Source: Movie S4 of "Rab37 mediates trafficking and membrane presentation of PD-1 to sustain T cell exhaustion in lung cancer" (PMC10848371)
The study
The authors ask how PD-1, an inhibitory receptor on the surface of T cells, is carried inside cells and presented at the plasma membrane, and test whether the small GTPase Rab37 has a part in it. T cells grow in suspension and are hard to film live, so the live imaging uses the human cell line 293T.

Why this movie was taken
It is the empty-vector condition, to be compared with a companion movie of cells expressing RFP-tagged Rab37. Live 293T cells were transfected with PD-1 tagged with GFP (green) and an RFP empty vector, that is, RFP without Rab37 (red), and expressed them for 16-18 h. Yellow is where green and red overlap. Single merged panel, confocal, 100x lens, 491 and 561 nm lasers. The caption gives one image every 10 s over 50 s; the file has many more frames (293) and no printed clock, so the time per frame is unsure. Scale bar 10 µm.

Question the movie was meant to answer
Where is the GFP-PD-1 signal in cells with the RFP empty vector, does it move, and does it overlap with the red signal over time?

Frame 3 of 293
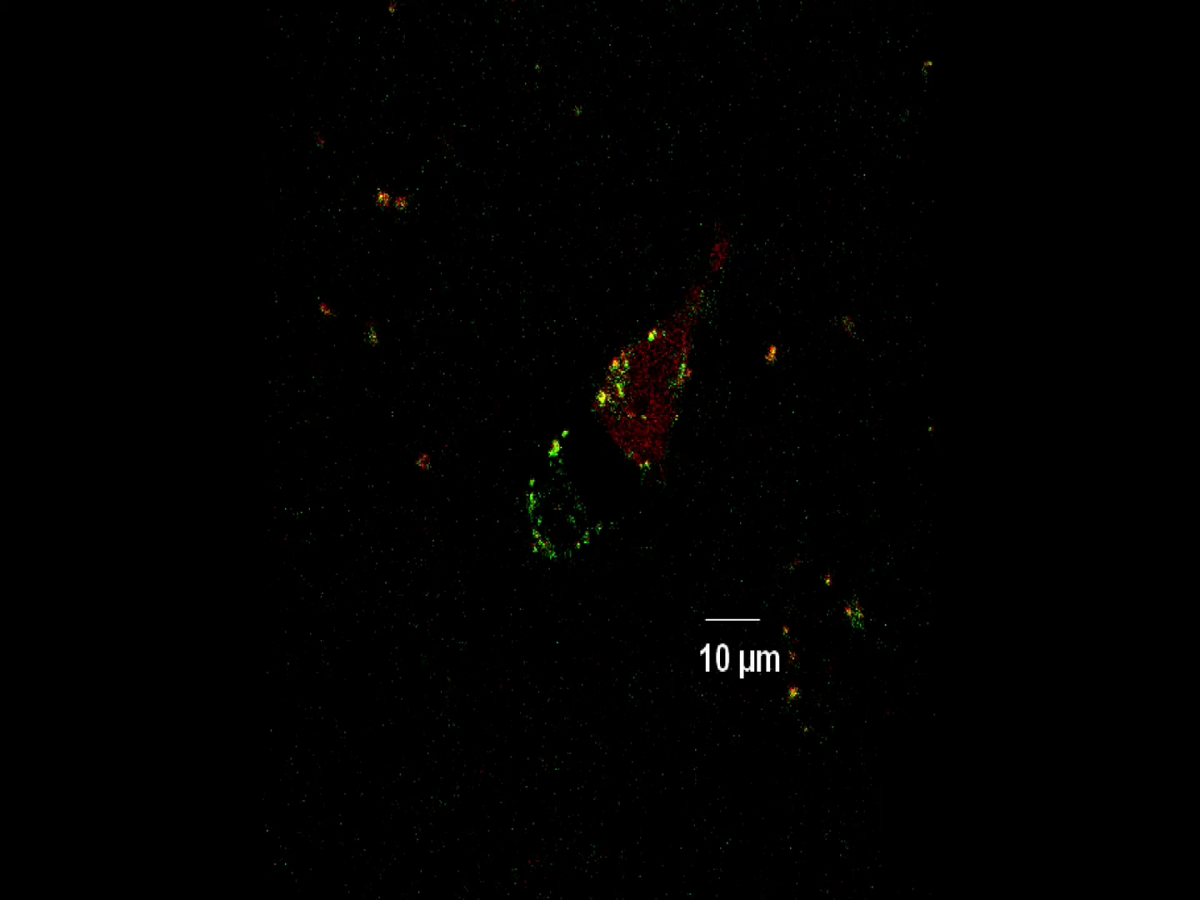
PD-1 is a single-pass membrane protein: the cell makes it in the endoplasmic reticulum, passes it through the Golgi, and carries it to the plasma membrane in vesicles, from which it can be endocytosed and then recycled or degraded. Rab GTPases help direct such carriers, and the paper asks whether Rab37 does this for PD-1. Here RFP has no Rab attached, so it should diffuse freely and give a baseline for PD-1 movement and chance overlap.

Two cells express GFP-PD-1. The elongated one also carries RFP, which fills its body and tapering process as expected of a soluble protein, sparing a small dark area that may be a vacuole or nucleolus. Its PD-1 sits in discrete clusters, mostly along the margins and crowded on one flank, probably vesicles or membrane patches, which this single plane cannot separate. The neighbour shows no diffuse RFP; its PD-1 outlines the periphery in puncta, with fainter spots inside. A smooth oval more than 10 µm long lies between the two PD-1 patterns. It lacks even the faint speckle of the medium, so it is probably cell interior: the neighbour's nucleus or an unlabelled third cell.

Several PD-1 clusters overlap with the RFP channel, but so do some in the RFP-negative neighbour and many particles outside both cells, probably debris or transfection complexes. Overlap here therefore need not mean shared carriers; bleed-through or autofluorescence could contribute. Movement cannot be judged from one frame.

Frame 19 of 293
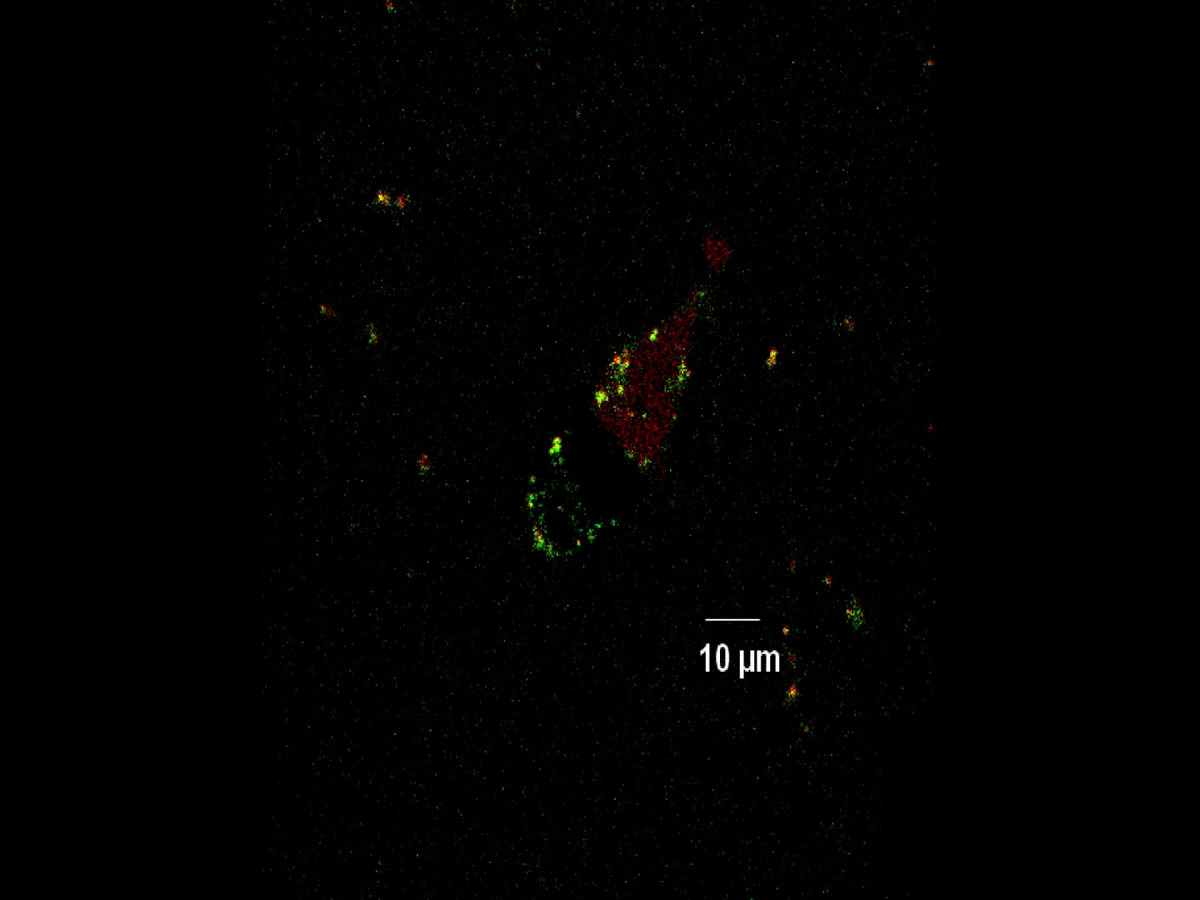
PD-1 stays largely where it was. In the RFP-positive cell the same clusters hold the crowded flank and the opposite margin, with only a slight rearrangement among those on the flank, and none travels across the cytoplasm. The neighbour keeps its peripheral puncta, though a small spot at its apex fades. Clusters this stable could be membrane patches or vesicles docked or tethered near the cortex. Small, fast carriers could still be missed against this noise.

The clearest change is in the process of the RFP-positive cell: its end goes from a narrow streak to a rounded swelling about 5 µm wide, while the stretch linking it to the body dims. Cytoplasm may be pooling in the tip as the process thins. The dark area in the cell body stays in place, which argues against a large focal shift, but a slight tilt that brings more of the tip into the plane would look similar.

RFP remains diffuse. Overlap persists at the same clusters and in the largely stationary particles outside the cells, so it still gives no evidence of co-transport.

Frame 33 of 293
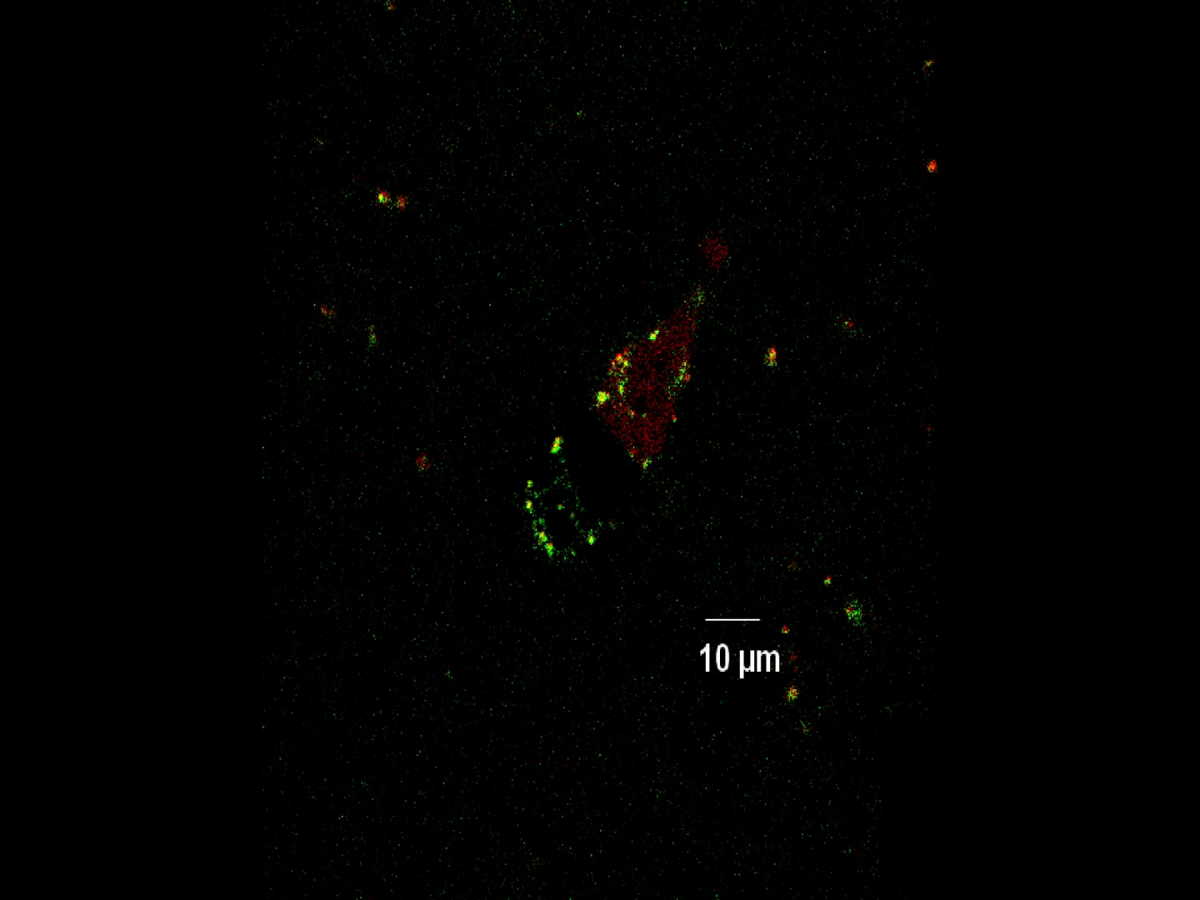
PD-1 again shows no long-range transport, but its pattern in the RFP-negative neighbour tightens slightly. The scattered signal along that cell's base thins, while a clump at its basal corner becomes compact and brighter; a small spot about 2 µm away is lost around the same time. PD-1 vesicles may be clustering or fusing near the cortex, as endosomes often do in other cells, though carriers leaving and entering a thin optical plane would look similar. The spots inside this cell shift little.

In the RFP-positive cell, the flank keeps the same clusters. On the opposite margin, one punctum with both signals creeps just under 1 µm along the edge, away from the process, as if it were carried with the cortex or moved over a short range. RFP otherwise remains diffuse rather than gathering into carriers that cross the cell with PD-1.

The swollen process tip persists in the same place and the dark area in the body is unchanged, so the swelling is unlikely to be a momentary focal flicker.

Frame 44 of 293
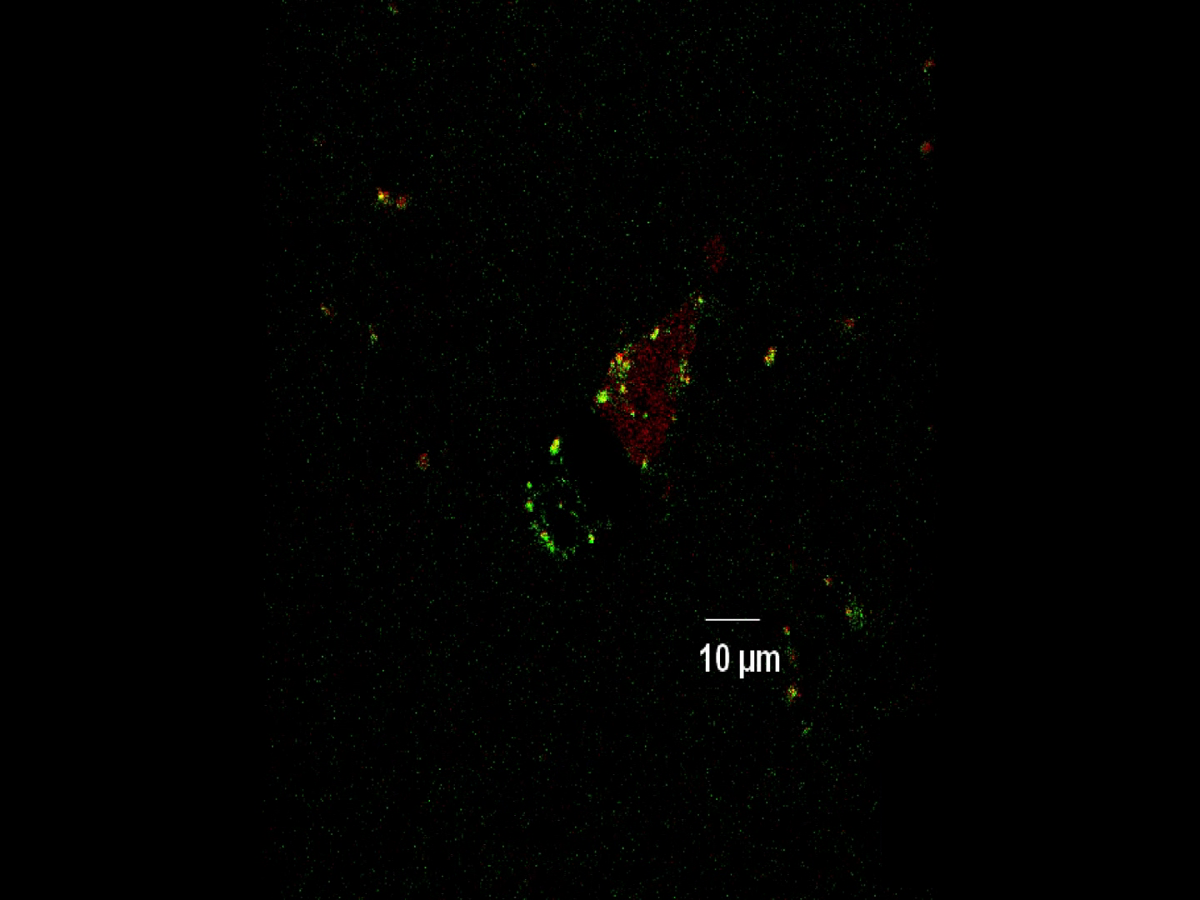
PD-1 continues to be rearranged locally without long-range transport. In the RFP-positive cell, diffuse PD-1 at the neck of the process gathers into a small spot, and a spot beside the dark area becomes clearer. PD-1 vesicles may be clustering there or entering the optical plane. The larger clusters on the flank and opposite margin hold their places, still consistent with tethering or confinement.

In the neighbour, the basal-corner clump loosens and dims while faint signal returns along the base. This weakens my earlier suggestion of clustering or fusion, because fusion should not reverse so readily; vesicles jostling or shifting through the plane fit better.

RFP stays diffuse in the cell body, but the process tip dims and narrows slightly, through cytoplasm leaving or a focal change. One RFP-channel-rich particle well outside the cells shifts about 3.5 µm, so not all of these particles are stationary. During that shift it shows briefly at both positions, so successive images are blended; quick movements would be smeared in this way and their speed cannot be judged.

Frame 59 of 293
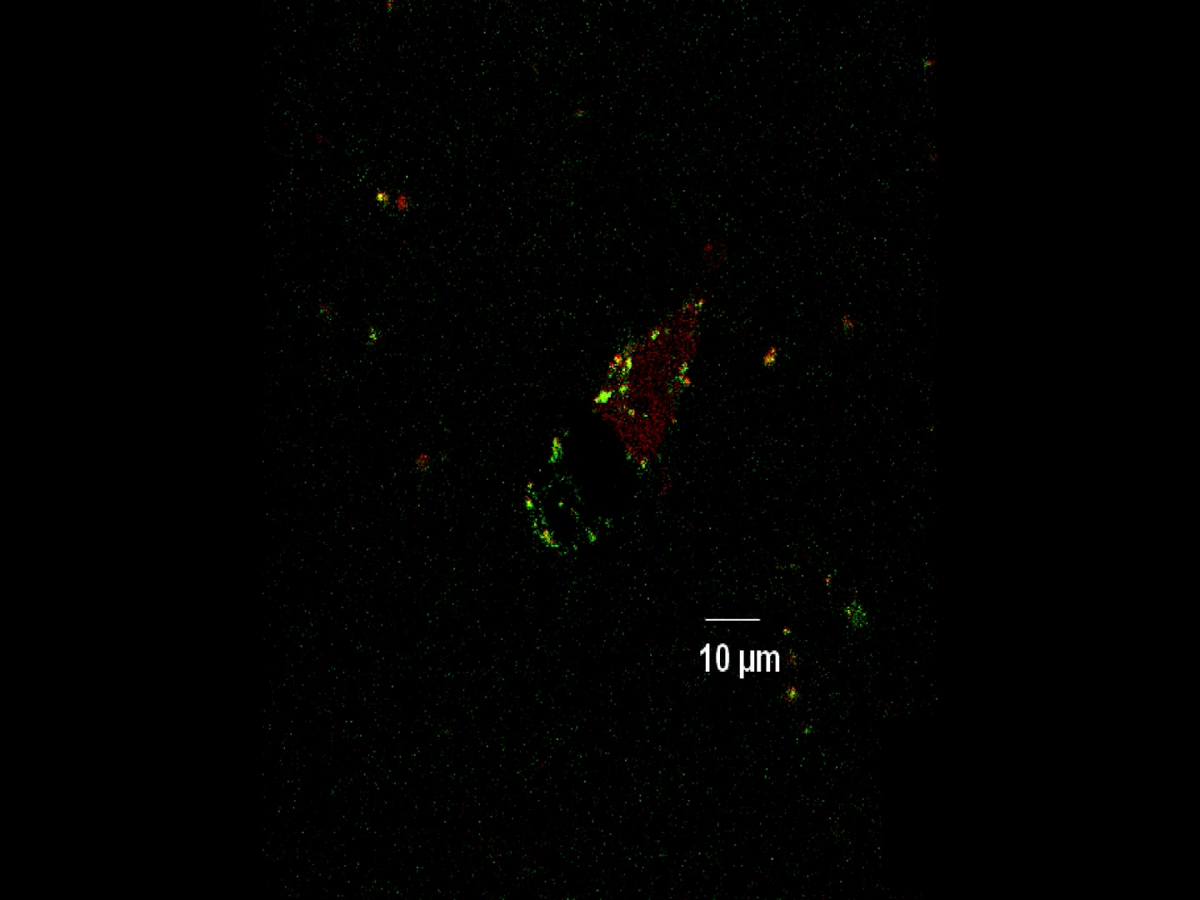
PD-1 clusters change shape but stay in place. In the RFP-positive cell, the outermost flank cluster becomes broader and brighter, while the crowded group above it resolves into two neighbouring puncta, one strong in GFP-PD-1 and the other with more RFP-channel signal. Vesicles are probably jostling or tilting within a tethered group; docking or fusion could also explain the brightening, but no incoming carrier is visible. The uneven RFP-channel signal suggests that overlap within this group is partial.

In the RFP-negative neighbour, the apical PD-1 clump stretches from a compact spot to a streak about 5 µm long, pointing toward the cell body, and the basal-corner spot dims. The streak could be a tubulating endosome, several vesicles spreading apart, or membrane seen edge-on; none clearly breaks away.

RFP remains diffuse in the cell body, but the process tip fades to a faint trace. It loses more than half its signal while the body loses little, so bleaching alone is unlikely. The tip fades where it is, without moving toward the body, which favours cytoplasm draining out or the process leaving the plane over a tip pulled back through it.

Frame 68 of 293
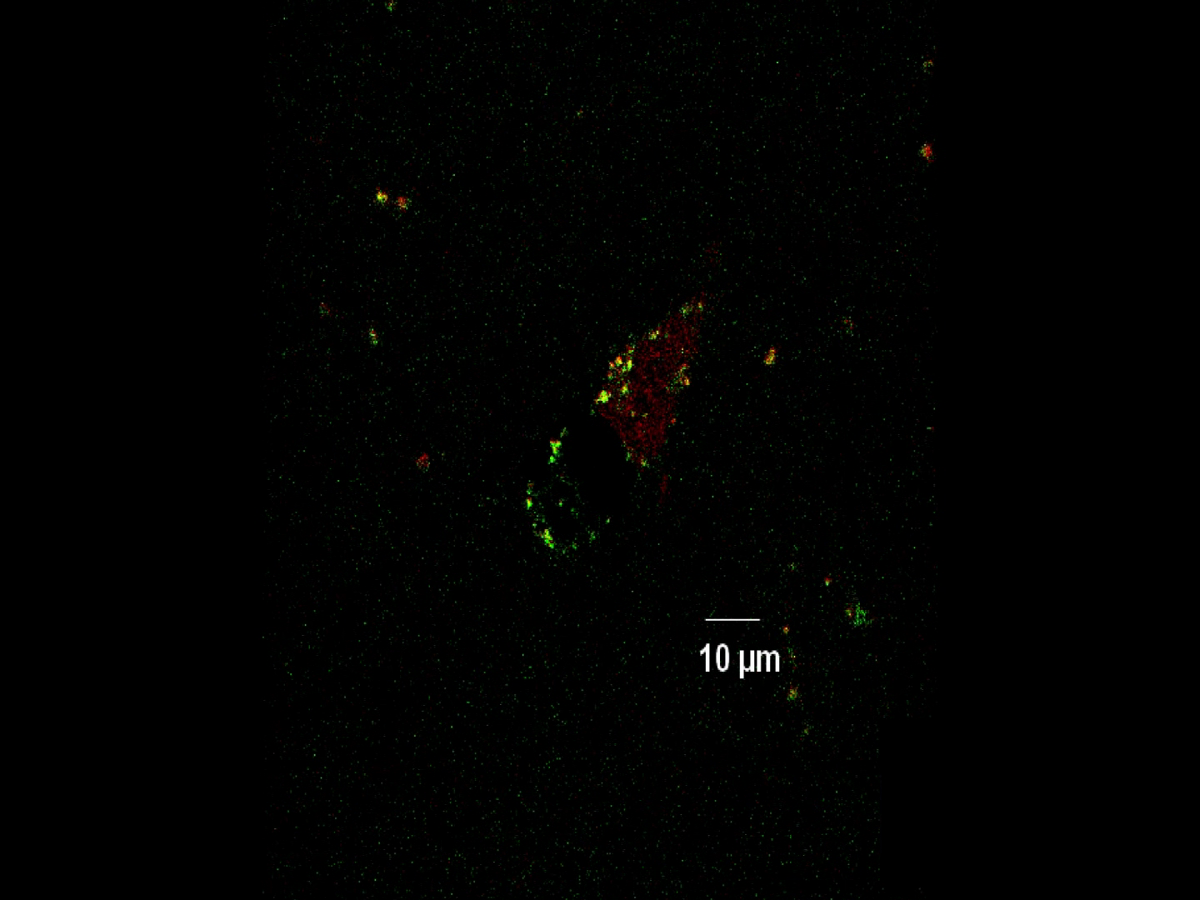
PD-1 is still only rearranged locally. In the RFP-positive cell, the outermost flank cluster shrinks back to a compact spot and the spot beside the dark area fades, while small puncta near the neck of the process become clearer. The reversal of the flank brightening weakens my earlier docking or fusion option; tethered vesicles jostling or tilting through the plane explain it better. The larger clusters keep their positions, and no carrier crosses the cytoplasm.

In the RFP-negative neighbour, the apical streak resolves into two or three adjoining puncta, favouring several vesicles over one tubule, although none moves away. The basal-corner spot nearly disappears.

RFP remains diffuse in the body. The tip of its process is now barely visible, while a faint red strand below the body sharpens slightly, so a tilt or focal shift is plausible.

A red-rich particle brightens far from both cells, probably drifting into the plane. Such particles carry both signals without a cell, so overlap alone remains weak evidence for co-transport.

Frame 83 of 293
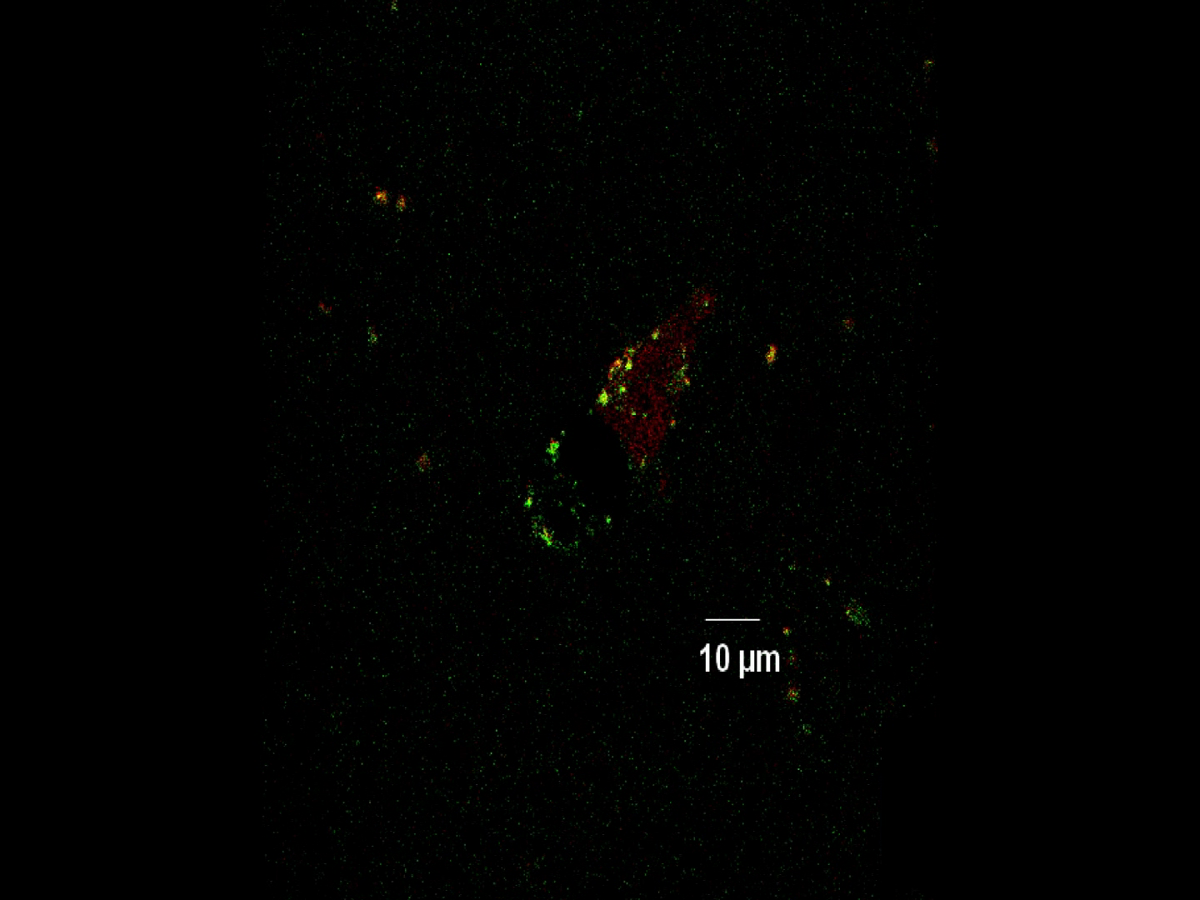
The RFP-positive cell loses the last RFP trace in its former process tip early in the interval; then the neck fills and rounds into a small RFP-rich knob, whose edge reaches about 1.5 µm further out than before. The tip faded without moving toward the body, so no retraction is actually seen. Cytoplasm may have drained back into the neck, or the process may have lifted out of the plane as the neck settled into it. The dark area in the body is unchanged, so any focal change was probably a local tilt.

PD-1 shows no long-range transport. The small puncta at the neck reduce to one faint spot within the knob, perhaps carried along as it reshapes, while the flank clusters keep their places. In the RFP-negative neighbour, the apical puncta draw back into a compact clump, again favouring jostling vesicles, and the basal-corner spot returns.

Part of the upper flank group looks richer in RFP-channel signal, but so does a particle outside the cells. Noise could therefore explain this without RFP joining PD-1 carriers; RFP itself remains diffuse.

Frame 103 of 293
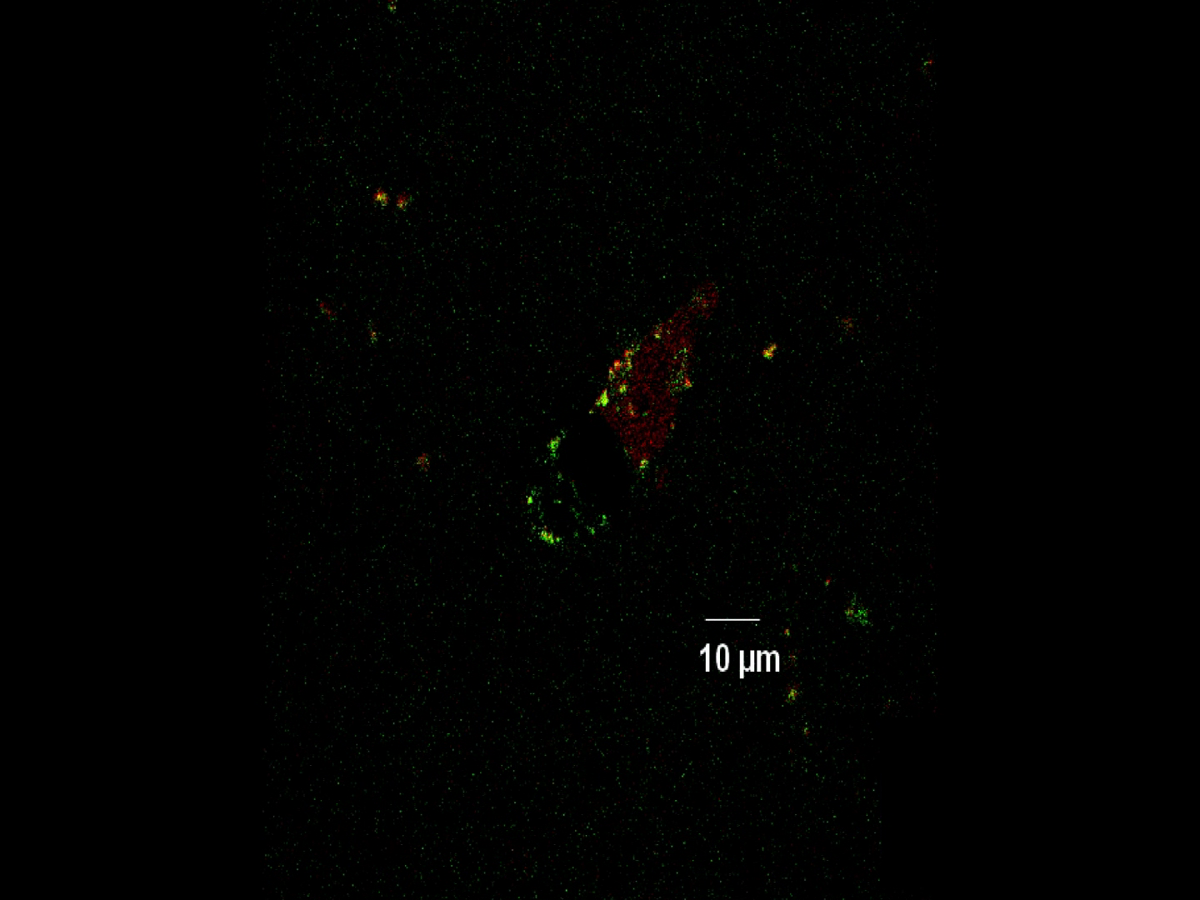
PD-1 makes a short shift in the RFP-negative neighbour but still no long-range transport. The spot at one end of this cell's base disappears early in the interval as a similar spot appears about 3 µm further along the base; by the end, signal spreads across both positions as a short row of puncta. One vesicle may have moved along the cortex and been joined by others, or different vesicles may have entered the plane; no intermediate positions are visible to decide.

In the RFP-positive cell, a PD-1 spot at the end opposite the process becomes compact and brighter and stays so, perhaps by local clustering, while the spots beside the dark area fade. The main flank cluster holds its place. The RFP-filled knob reaches about 1 µm further out, mostly early in the interval, and then holds steady. This small extension speaks against a cell still pulling its process in; cytoplasm refilling the neck or membrane settling into the plane fits better.

RFP remains diffuse. Some flank puncta look richer in RFP-channel signal, but an extracellular particle becomes richer in GFP-channel signal, so noise fits better than sustained GFP bleaching.

